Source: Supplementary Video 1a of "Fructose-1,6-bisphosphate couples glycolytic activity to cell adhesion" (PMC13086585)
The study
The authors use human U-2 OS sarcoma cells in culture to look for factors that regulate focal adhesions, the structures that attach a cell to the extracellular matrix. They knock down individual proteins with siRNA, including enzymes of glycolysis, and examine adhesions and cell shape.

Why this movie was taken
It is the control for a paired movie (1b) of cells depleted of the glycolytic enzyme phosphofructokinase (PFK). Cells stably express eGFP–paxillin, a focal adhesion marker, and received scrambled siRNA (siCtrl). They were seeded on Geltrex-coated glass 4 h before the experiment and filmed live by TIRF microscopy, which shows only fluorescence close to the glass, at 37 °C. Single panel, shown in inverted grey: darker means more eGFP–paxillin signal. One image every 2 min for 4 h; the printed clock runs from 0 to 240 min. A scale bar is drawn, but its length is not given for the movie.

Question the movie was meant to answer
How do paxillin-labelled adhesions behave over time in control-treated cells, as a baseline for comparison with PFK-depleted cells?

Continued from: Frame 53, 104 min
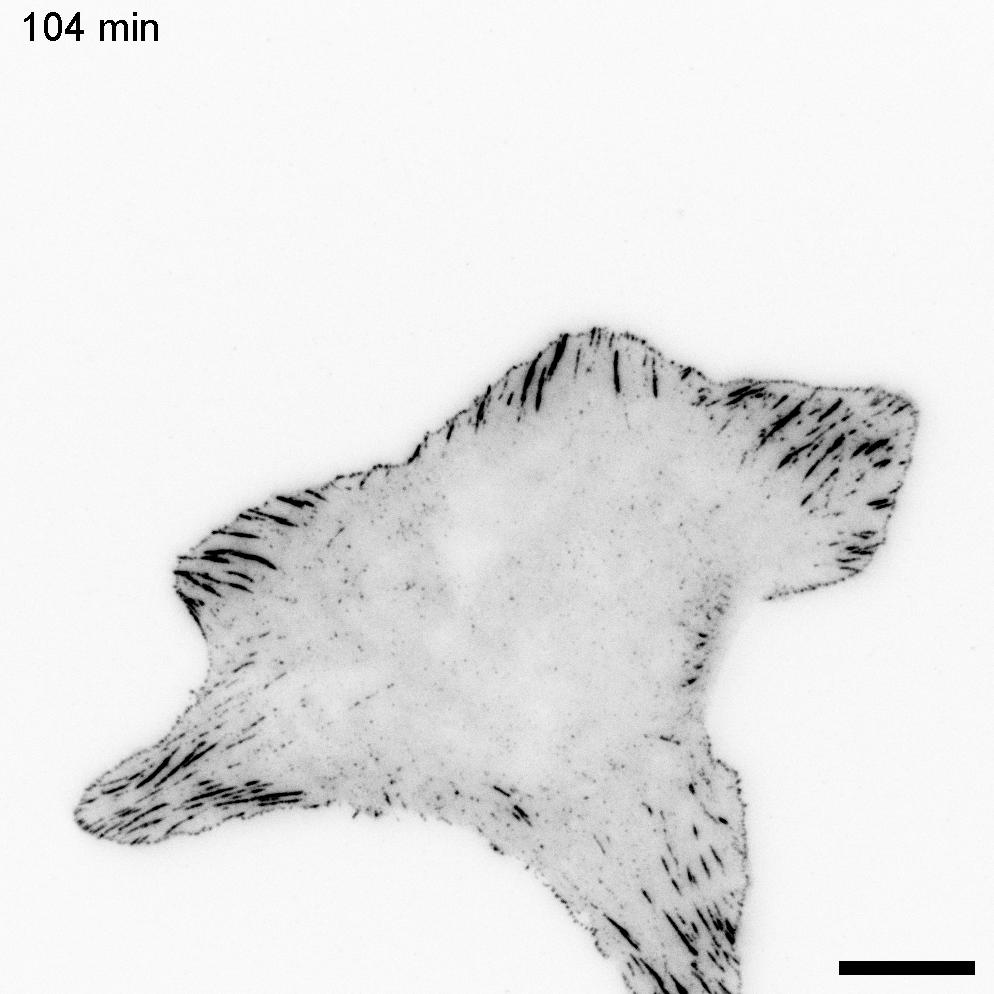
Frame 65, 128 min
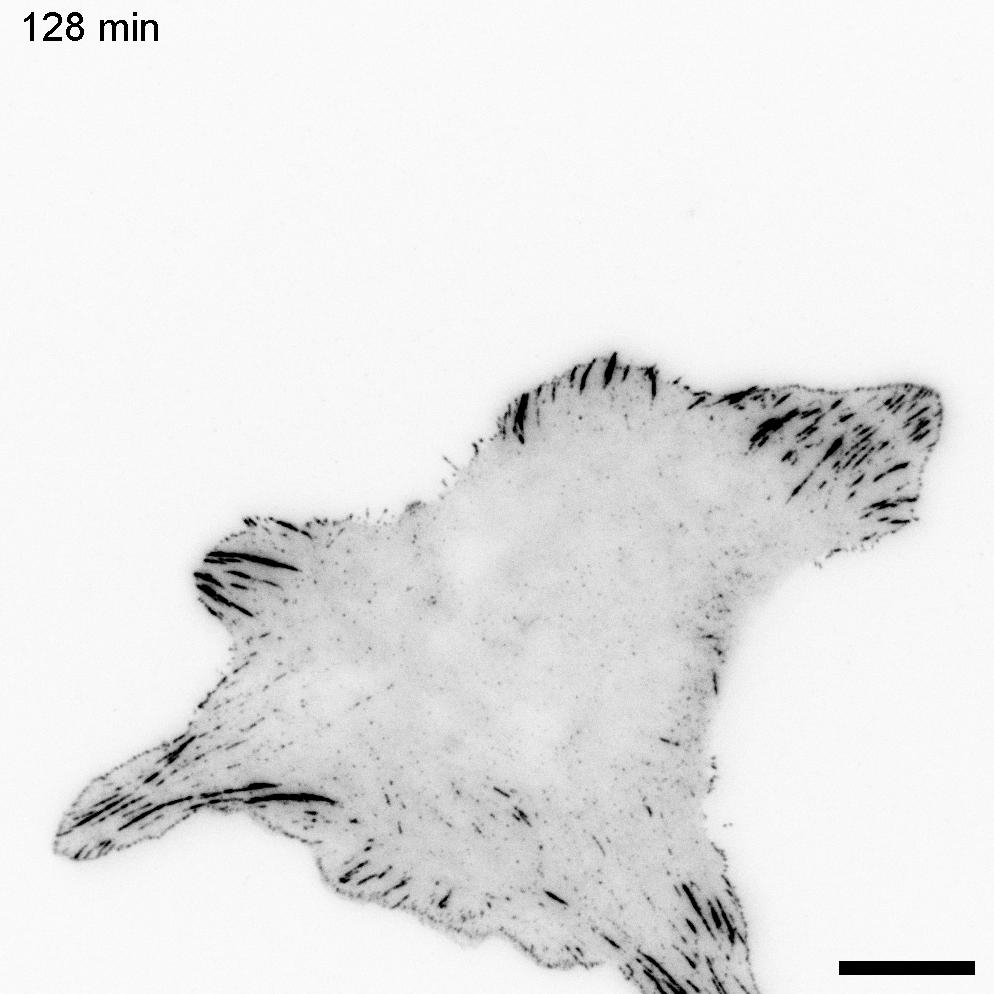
The cell opens a new front along the concave arc between its two lower corners. A thin lamella bulges out by 112 min, then spreads sideways until much of the arc is filled by 128 min. Fine paxillin adhesions are visible by 116 min, and short plaques facing the edge by 120 min, so maturation takes only minutes, probably as branched actin engages actomyosin. This arc held few large adhesions, which weakens my earlier guess that protrusion starts where they gather.

The opposite lower corner narrows and lengthens while a long adhesion along its inner margin thickens and grows toward the body until about 120 min, as expected under rising tension. It persists as lamella later forms outside it.

Elsewhere the margins retract. The upper lobe and shoulder draw in with fewer, heavier plaques, and the edge between them leaves paxillin dots outside, probably on retraction fibres. The former tail corner still creeps forward at its tip but withdraws along its underside, so its gain is now partly offset.

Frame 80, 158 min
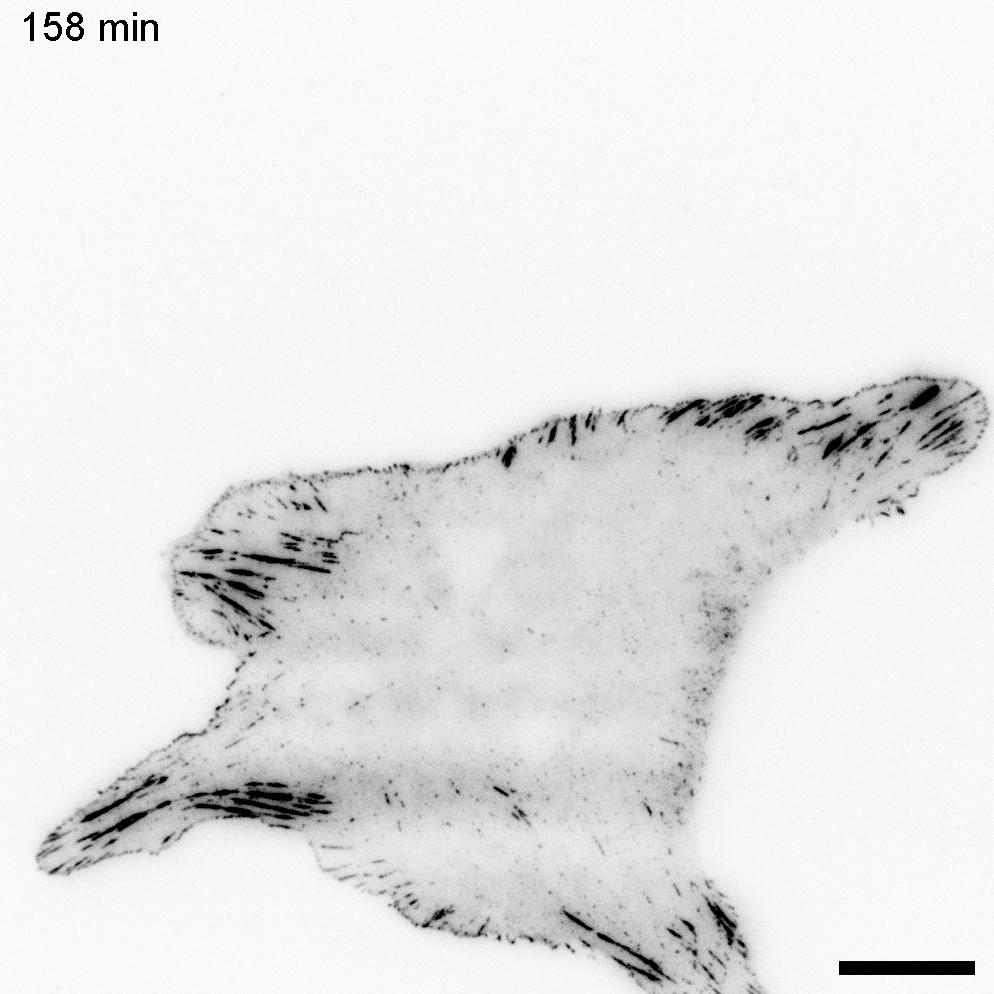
The cell reverses the retraction of its shoulder and reactivates the margin beside it, so retracting edges here remain able to protrude. A thin lamella with fine paxillin dots first fills the notch between shoulder and upper lobe, from about 132 min. The shoulder stays compact, with dense plaques, until about 148 min, then lamella spreads around it by 158 min, probably a burst of branched actin assembly. Protrusion therefore arises both from plaque-rich and plaque-poor edges. The upper lobe keeps sinking and is absorbed into a nearly straight margin.

The former tail corner tapers as its tip advances and its underside withdraws; a large plaque builds near the tip from about 138 min, as expected if load narrows onto fewer anchors. Brightness comparisons after about 148 min are unreliable because illumination becomes uneven.

The front along the lower arc stalls and draws back after about 144 min, its edge turning jagged as a long plaque forms toward the neighbouring corner. In the opposite lower corner, the long inner adhesion gives way to several parallel plaques, through splitting or new assembly alongside.

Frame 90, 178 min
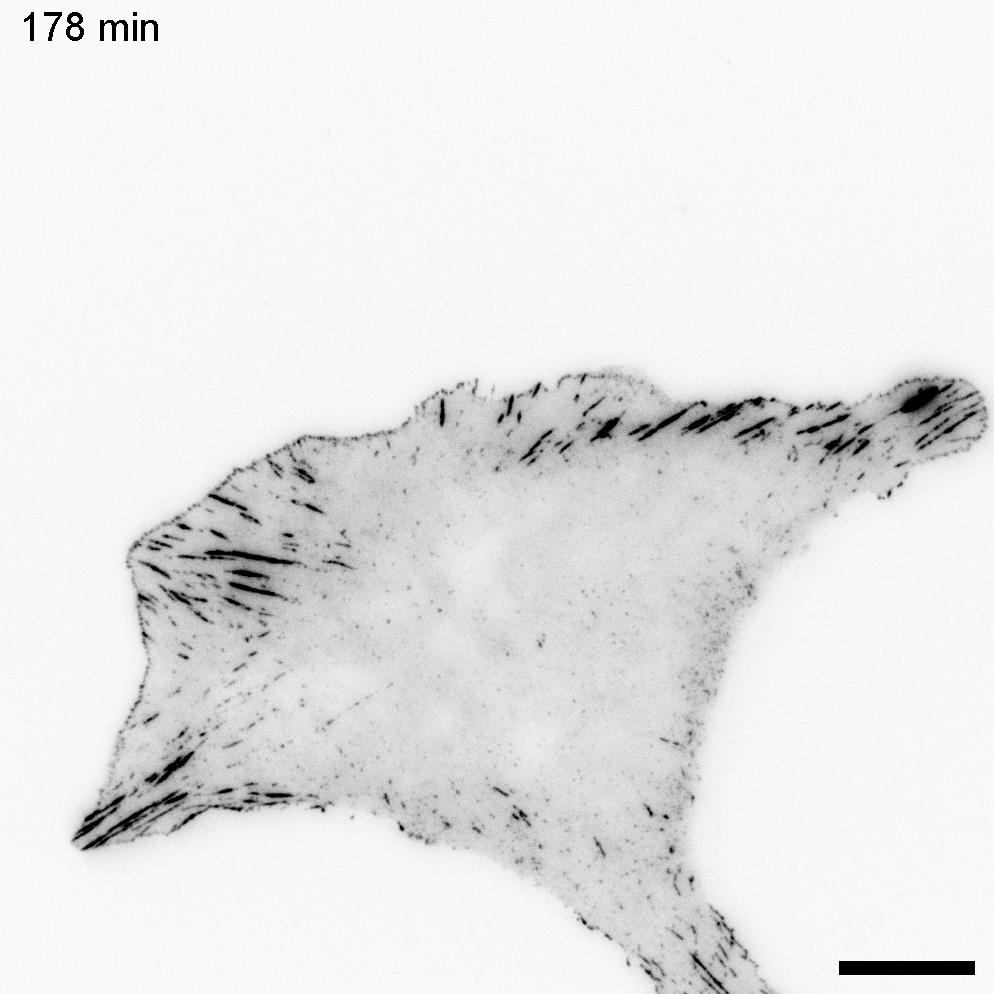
The cell shifts protrusion to its upper and shoulder margins while withdrawing from the lower arc, so spreading and retraction are again concurrent. Lamella from the shoulder sweeps across the notch to the opposite lower corner, mostly closing it by 168–172 min. Fine paxillin adhesions line this new edge and plaques develop behind it, while the shoulder's older plaques partly shorten and disassemble.

The margin that absorbed the upper lobe also reactivates. A lamella bulges out by 168–174 min, then its peak shifts toward the former tail corner as the trailing stretch turns jagged over short plaques. This suggests actin assembly travelling sideways, with actomyosin pull taking over behind it.

The lower arc draws back and loses its plaques, including the long one toward the corner, so the front built there by 128 min was transient. The opposite lower corner's tip retracts and sharpens as adhesions gather there and its inner plaques thin, probably sliding or remodelling under tension. By contrast, the large plaque near the former tail tip persists and broadens while that tip barely moves, consistent with a stable anchor.

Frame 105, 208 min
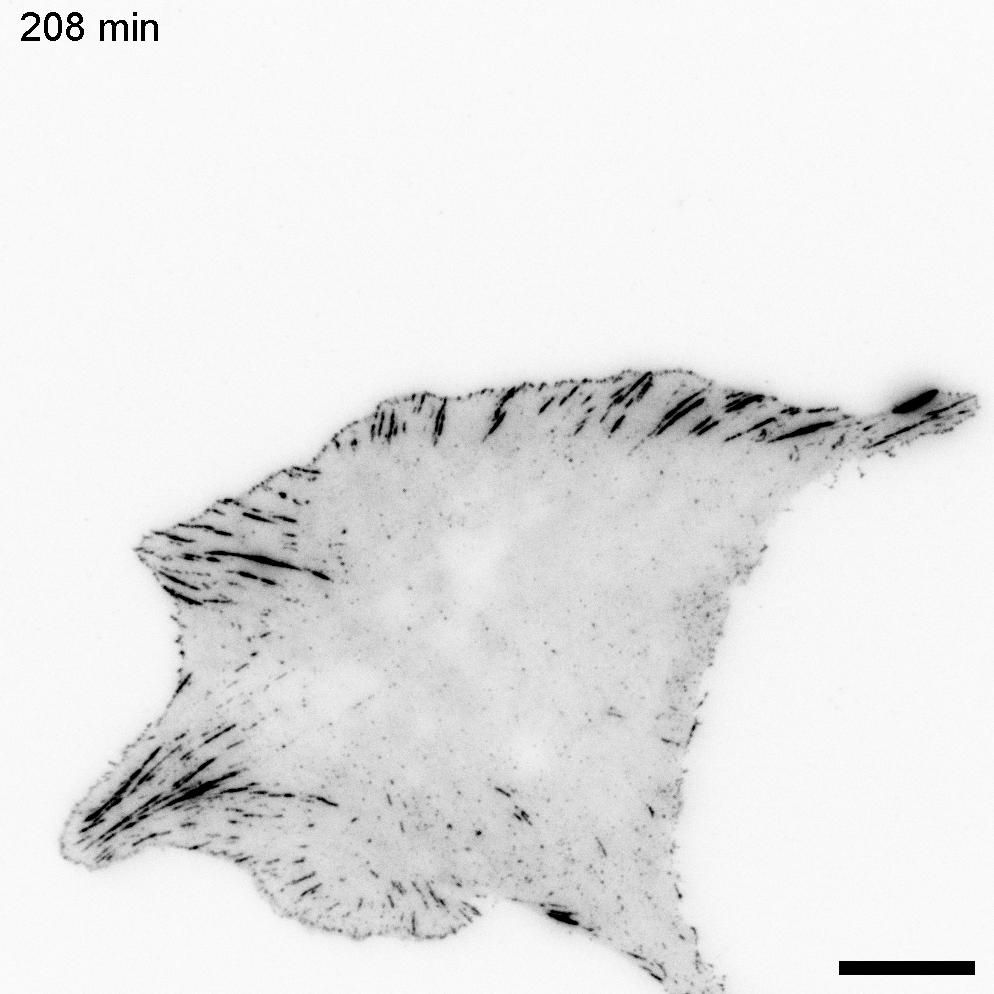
The cell re-protrudes from the lower arc it had just abandoned, so losing plaques there did not prevent another round of spreading. A small lamella with paxillin dots appears by 188 min and sweeps toward the opposite lower corner by 198 min. The first short plaques facing the edge are present by 196–200 min and multiply by 202–208 min, again a maturation of minutes, while the part nearest that corner already draws back. A heavy plaque forms beside the new lobe by 204 min, probably where the adjoining concave edge pulls on a fresh anchor. The corner itself builds a fan of long plaques, then rounds out with thin lamella.

The margin between this corner and the shoulder bows inward, partly undoing the earlier notch closure, while the shoulder's longest plaque grows inward, as expected under sustained tension. Along the upper margin, lamella also spreads toward the shoulder by 192 min, so actin assembly there did not simply travel tailward; a row of aligned plaques consolidates behind.

The former tail corner keeps narrowing, steadily rather than in a burst, and loses about a third of its width over the interval. Its tip stays anchored by the persistent plaque and begins to withdraw only after about 200 min. The nearest lower corner thins and loses plaques.

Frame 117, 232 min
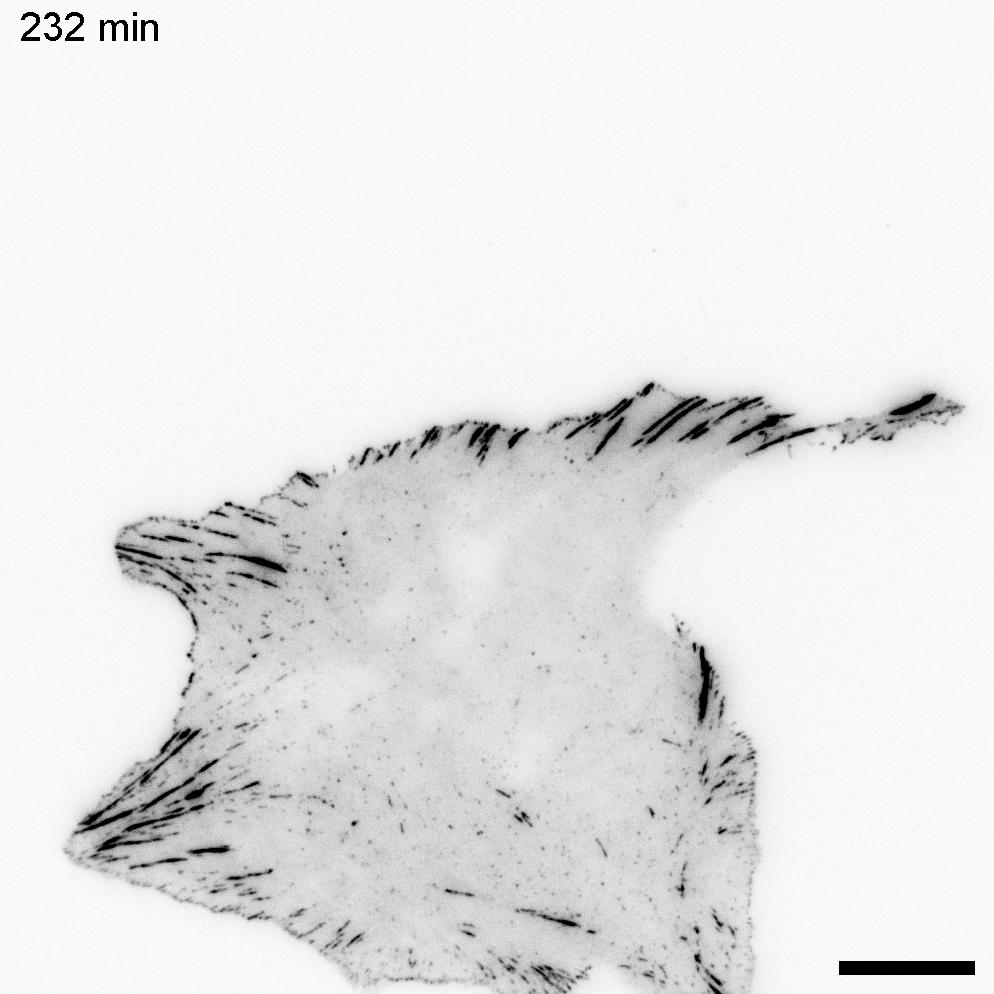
The cell is returning its former tail corner to a tail-like state while reactivating the flank below it. Beneath that corner, the nearly adhesion-free margin caves in from about 216 min, deepening into a smooth, rounded bay by 224 min, probably because contraction meets little anchorage there. The corner becomes a thin neck, and its long-lived plaque thins without lengthening, losing paxillin but still holding.

The bay's lower end stops at a plaque. Small edge-parallel adhesions there consolidate into one heavy plaque by 224 min, consistent with rising tension along the bay's rim. Just below, a lamella emerges by 216–220 min and spreads along the flank toward the lower corner, with plaques appearing within minutes.

The lower-arc lobe spreads toward the same corner, enclosing its heavy edge plaque, which then thins, as expected if the load has moved outward. The opposite lower corner loses its thin rim and sharpens over thick plaques. The upper margin mostly retracts, its plaques crowding inward, while the shoulder tip extends and its longest plaque shortens.

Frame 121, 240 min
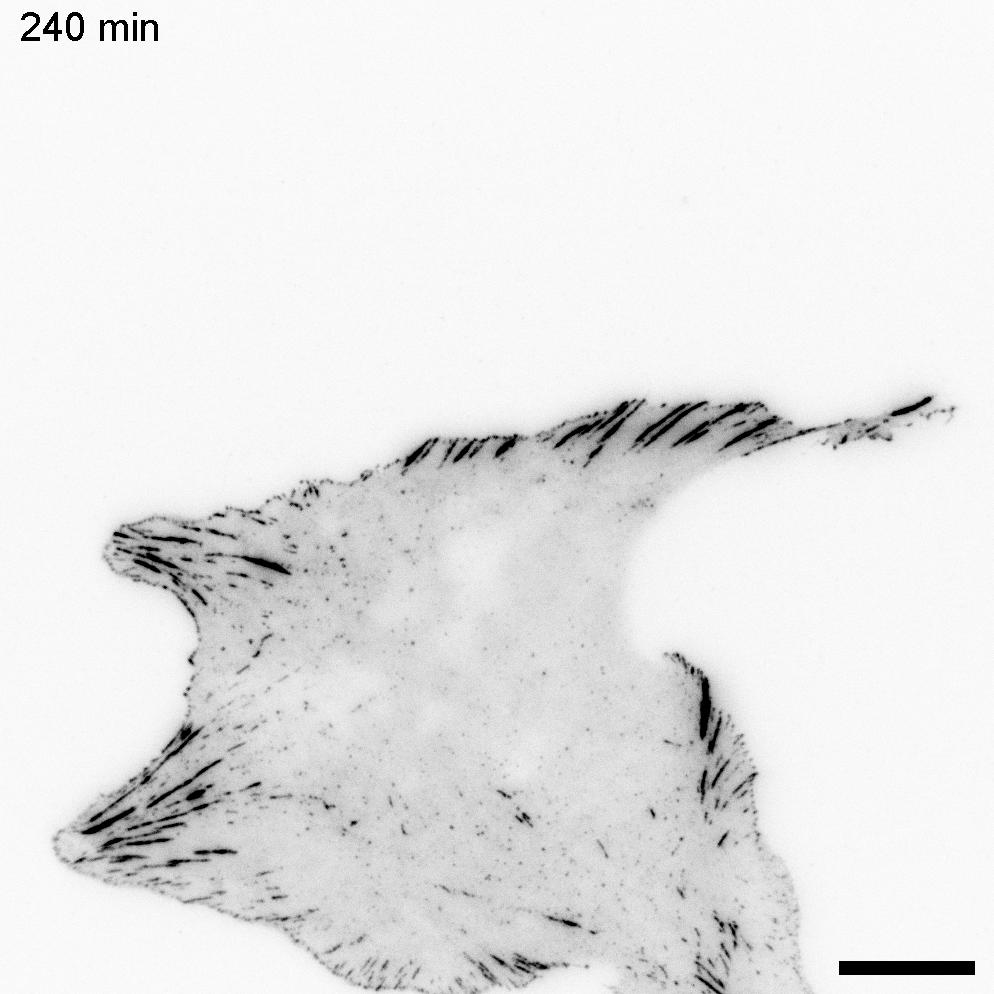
The cell ends the movie still remodelling: its bay and tail withdraw while the flank and corners spread. The bay's almost adhesion-free rim moves slightly further into the body. The heavy plaque at its lower end loses its bay-facing end and extends at the other, so this anchor is sliding or being rebuilt rather than fixed. Small adhesions gather along the rim beside it, probably sharing the load. The tail thins to a strand, its long-lived plaque shrinking but still attached.

On the reactivated flank, dots become aligned plaques while thin lamella widens below, mainly after 234 min. The shoulder and opposite lower corner push thin lamella beyond their plaques, and the lower lobe gains short edge-facing plaques. Along the upper margin, plaques consolidate, and a pointed projection held until 238 min is gone by 240 min, probably after its anchor released.

With PFK intact, this one cell thus sustained adhesion assembly, maturation and disassembly for 4 h without a lasting front, a baseline for the depleted cells.

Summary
This U-2 OS cell attaches to Geltrex through paxillin-containing adhesions that it keeps building and dismantling. Generally, actin polymerisation pushes thin edges outward and actomyosin pull then matures some of the new adhesions. The frames fit that cycle: fine paxillin dots line advancing edges and become aligned plaques within minutes, while older plaques disassemble, persist or shift as margins withdraw.

The cell first filled its concave bay from the hooked lobe (about 30–54 min) as its upper lobe retracted. Its tail corner became a protrusion by 64–68 min and was broad and well anchored by 104 min. Further protrusions followed at the lower arc (112–128 min), shoulder and upper margin (148–178 min), and lower arc again (188–208 min). The former tail corner narrowed steadily from about 150 min, and its tip withdrew after 200 min. A nearly adhesion-free bay deepened beneath it from 216 to 240 min, while the neighbouring flank spread. No front lasted, yet the in-field part of the cell ended about 1.2 scale-bar lengths from its start, away from the upper lobe.

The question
In this control cell, the larger paxillin adhesions are mainly peripheral, aligned and dynamic for 4 h; plaques cover a steady quarter to a third of the outermost rim even as individual adhesions are replaced. They assemble at protruding edges, mature within minutes (112–120 and 188–202 min), and last very different times. In other U-2 OS cells, mature adhesions last about 55 min on average (PMC3726642); here the tail-tip plaque lasts about 100 min. Large plaques do not prevent retraction (0–54 min), and plaque loss does not prevent renewed spreading (178–208 min). Plaque growth is not a tension gauge, because U-2 OS adhesions grow equally fast after a 75% cut in cellular tension (PMC3726642), so tension readings here are guesses.

The movie answers the question clearly in qualitative terms for this cell; 0, 42, 104, 178 and 240 min show the redistribution. As a baseline it is only partial: it follows one cell, part of which leaves the field from about 74 min, without measured turnover rates. The control for movie 2b also moves its fronts around, but keeps many plaques under its body, so peripheral placement is not a fixed control feature. The paired PFK-depleted cell keeps its large adhesions mostly in end pads joined to the body by tapering, adhesion-poor arms; more cells are needed to attribute this to PFK.

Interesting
First, the tail corner became a front and then tail-like again (0, 104, 240 min). Local switching between Rac-driven protrusion and Rho-driven contraction could explain this. The reversal is certain, the mechanism a guess; Rac and RhoA biosensors, with local photoactivation, would test it.

Second, an isolated plaque behind the lower margin starts within a heavy edge cluster, is left inside as the margin moves on, and then stays almost in place for 4 h while slowly losing most of its area. Fibrillar adhesions generally form as α5β1 integrin moves inward out of focal adhesions (PMC7328166), so a stationary remnant of an old focal adhesion seems at least as likely. I am confident that it persists and unsure of its identity; active α5β1 labelling, a better fibrillar marker than tensin-1 in that study, plus FRAP would help.

Third, small adhesions under the cell body fall about threefold in density by 112 min, then partly recover by 240 min as adhesions of spreading regions come to lie inside the cell. Haze dims by about a third by 144 min and then levels off, but the fall remains after correcting for it, so bleaching alone does not explain it. Continued maturation after plating or membrane lifting could contribute. The other control shows no such fall, so it may be particular to this cell. Filming more control cells, starting at later plating times, would separate these.

